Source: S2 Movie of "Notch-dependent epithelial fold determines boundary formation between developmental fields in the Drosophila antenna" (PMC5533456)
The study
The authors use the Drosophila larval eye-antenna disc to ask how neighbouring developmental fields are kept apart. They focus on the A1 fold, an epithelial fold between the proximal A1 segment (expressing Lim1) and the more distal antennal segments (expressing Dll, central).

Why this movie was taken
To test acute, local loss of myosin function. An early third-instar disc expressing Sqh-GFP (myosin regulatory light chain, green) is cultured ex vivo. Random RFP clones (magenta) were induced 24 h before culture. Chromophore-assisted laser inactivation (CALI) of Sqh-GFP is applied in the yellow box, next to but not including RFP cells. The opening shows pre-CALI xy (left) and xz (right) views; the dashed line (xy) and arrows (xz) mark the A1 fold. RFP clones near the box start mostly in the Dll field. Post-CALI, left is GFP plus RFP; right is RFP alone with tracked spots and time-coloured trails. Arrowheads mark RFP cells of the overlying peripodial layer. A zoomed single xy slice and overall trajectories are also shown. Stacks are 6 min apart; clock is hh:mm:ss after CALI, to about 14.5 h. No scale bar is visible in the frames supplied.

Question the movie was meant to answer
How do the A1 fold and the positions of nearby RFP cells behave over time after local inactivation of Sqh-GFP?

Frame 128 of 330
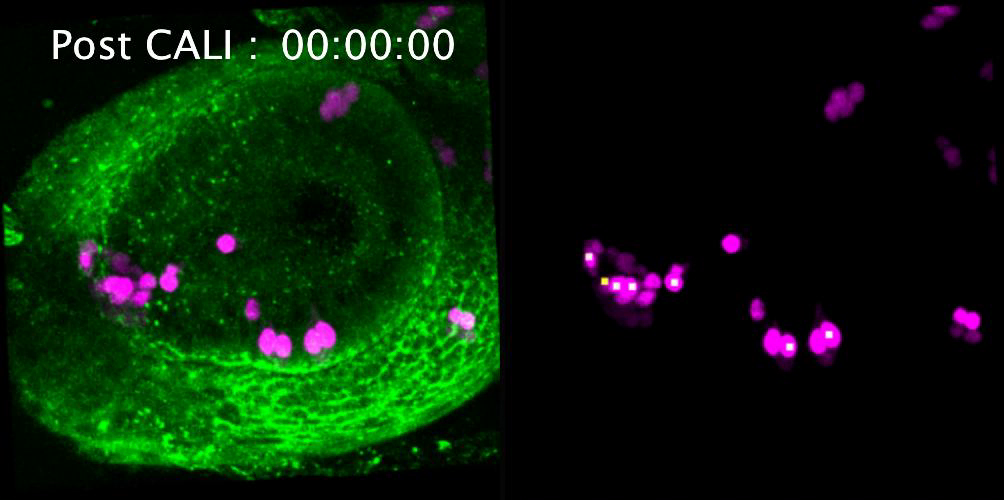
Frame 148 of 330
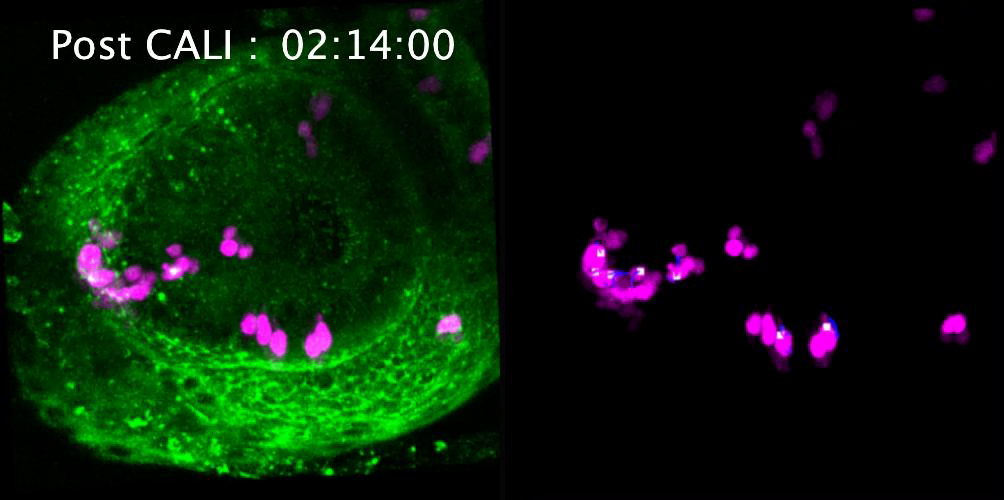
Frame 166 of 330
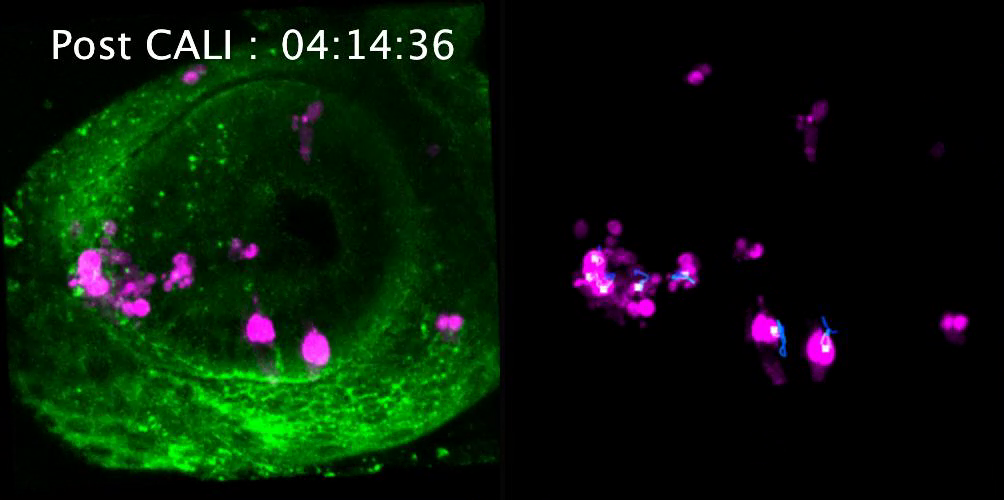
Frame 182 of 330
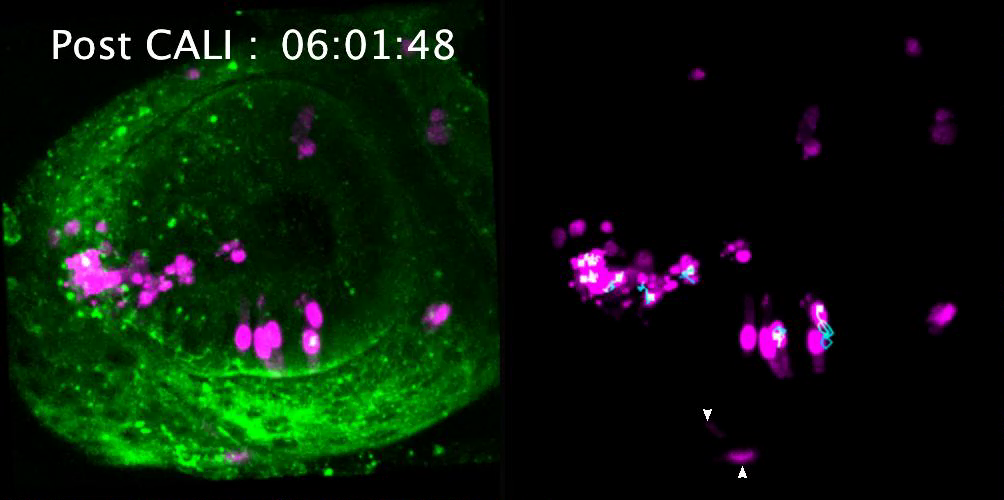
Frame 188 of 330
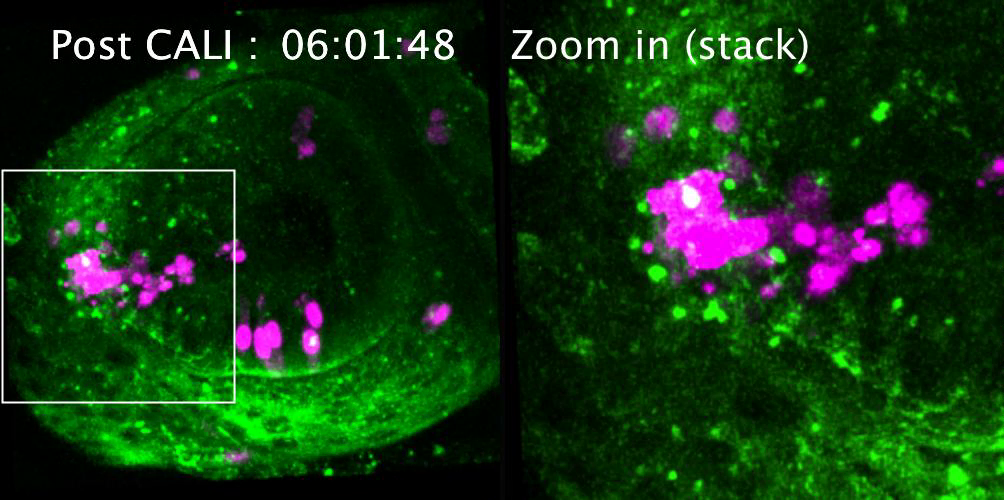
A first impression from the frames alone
Crossing comes about four hours after myosin loss, once the Sqh-GFP signal has partly recovered. Frames: Sqh-GFP in the treated stretch is lowest at time zero and partly returns by about 2 h, yet the tracked cells loop on the Dll side until about 4 h. They pass the mapped line at 4-6 h, when the edge again looks discontinuous. Established: disc epithelia also resist mixing through adhesion and geometry, and GFP signal is not the same as active myosin. Inference: acute loss of tension may not release the cells directly. It may instead start a slower process, such as the furrow unbending, adhesion remodelling or a second failure of the myosin edge, and this would set the lag. The fold could then act as a mechanical memory that outlasts its motor. The lag could also simply be the time needed for damaged cells to deteriorate.

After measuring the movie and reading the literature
Four-hour crossing lag cannot be pinned down
In one cultured fly disc, two of two highlighted cells pass the authors' drawn fold line about four to five hours after local myosin inactivation, but small shifts of that line, or of the sliding tissue beneath it, move the time anywhere from zero to six hours, so no fold 'memory' can be read from it.

The tests that would decide this finding cannot be run here: fold depth in this disc after laser inactivation, myosin activity, and crossing times in the other treated discs. What remains is 2 crossing cells in 1 disc.

The antennal A1 fold keeps Dll cells apart from Lim1 cells, and the authors inactivated Sqh-GFP beside one stretch of it. The first reader saw cells cross about four hours later, after the GFP had partly returned, and suggested that the fold outlasts its motor.

The recovery is seen. Relative to untreated flanks, GFP in the treated arc is lowest at time zero, higher by two hours and higher still at six. With the authors' static line, 2 of 2 cells are mostly on the Dll side until about 4 h, last return to it at about 4.5 and 5.5 h, and end 2-3 um beyond it at 6 h. The colour bar beside the 6 h map misleads, because the tracks use the 14:31 scale. Two details fail: 1 of 2 cells starts on the line, and the treated edge does not break again but fills.

The timing is fragile. Local matching suggests that the west edge slides 2-2.6 um towards A1 by 6 h, and 3 of 4 non-crossing track groups shift the same way. Against this, 1 of 4 groups, near the box, moves the other way, and only 1 of 3 edge traces moves clearly. Varying line and drift over 15 plausible settings, both cells stay late in 9 and not in 6; the last return ranges from none to 6.5 h. So I do not claim that the lag is false, only that it is unmeasured.

The cause is untested, and the published evidence leans against memory. A disc fixed right after inactivation already has a reduced fold, while Moe::GFP treatment spares it. The clock starts after 2.5 h of laser cycles. Crossing and non-CALI cells do not differ in displacement (S6C), so a late crossing could simply be jitter through a weakened barrier. The late crossing is plotted in Fig 5E, and the text places it within six hours, after which Sqh-GFP and the fold recover. S3, without inactivation, shows 0 of 4 cells ending across and cannot repeat the timing.

Shape outlasting contractility is known in wing discs (PMC7480841) and in the ventral furrow (PMC8896829), without lineage crossing. What is left as new is technical: early partial GFP return and the dependence of crossing time on the reference line.

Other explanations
(1) Random-walk first passage through a barrier already weakened by CALI, so late crossing is real but needs no special delay (about 35%). For: displacement of crossing (N=5) and non-CALI (N=13) cells not different (S6C); fold already reduced right after CALI in a companion disc. Against: waiting times known for only 2 cells.
(2) Fold memory, slow unbending or adhesion remodelling (about 10%). For: late crossing survives in 9 of 15 settings; disc shape can outlast contractility (PMC7480841). Against: fold reduced immediately in Fig 5A', one different disc; zero time follows about 2.5 h of CALI.
(3) Cell damage (about 7%). For: small RFP bodies and green puncta near the clone from about 4-6 h. Against: authors report intact architecture at 6 h, alteration after 12 h.
(4) Second failure of the myosin edge (about 3%). Against: gap fills. GFP is not activity, so this is weakened, not excluded.

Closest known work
Nearest: PMC5533456 (opened), the source itself. Same cells, crossing and GFP recovery; it does not discuss a lag or partial GFP return by 2 h.
PMC7480841 (opened): wing-disc curvature is maintained after ROCK or actin inhibition, through the matrix. Same idea of shape without motor, in a disc; no boundary crossing.
PMC8896829 (opened): mesoderm folding continues after late actomyosin inhibition. Different tissue; no boundary crossing in passages read.
PMC12951602 (opened at search terms only): divisions challenge an embryonic actomyosin boundary; no crossing delay found there.
PMC5964650, PMC6218478: abstracts only.
Left as new: partial GFP return by 2 h (1 disc) and the demonstration that crossing time depends on line and drift. Both are technical.

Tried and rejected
My own first reading, that the lag is mostly an artefact, was narrowed after checks: late crossing survives in 9 of 15 settings and 1 of 4 non-crossing track groups moves against the drift. Time from the frame-218 printed bar: rejected, colours follow the 14:31 bar. First line fit contaminated by tracks (rms 3.4 px), refit (0.5 px). Whole-frame matching showed no x drift and phase correlation only about 5 px, in the same direction; local masked matching gave 7-10 px. Inner-edge tracing noisy: 1 of 3 bands moves clearly left (121 to about 105 px), 2 of 3 show no steady trend, which weakens the drift correction. Pre/post intensities not compared because display scaling differs. Searches found no report of a crossing lag.

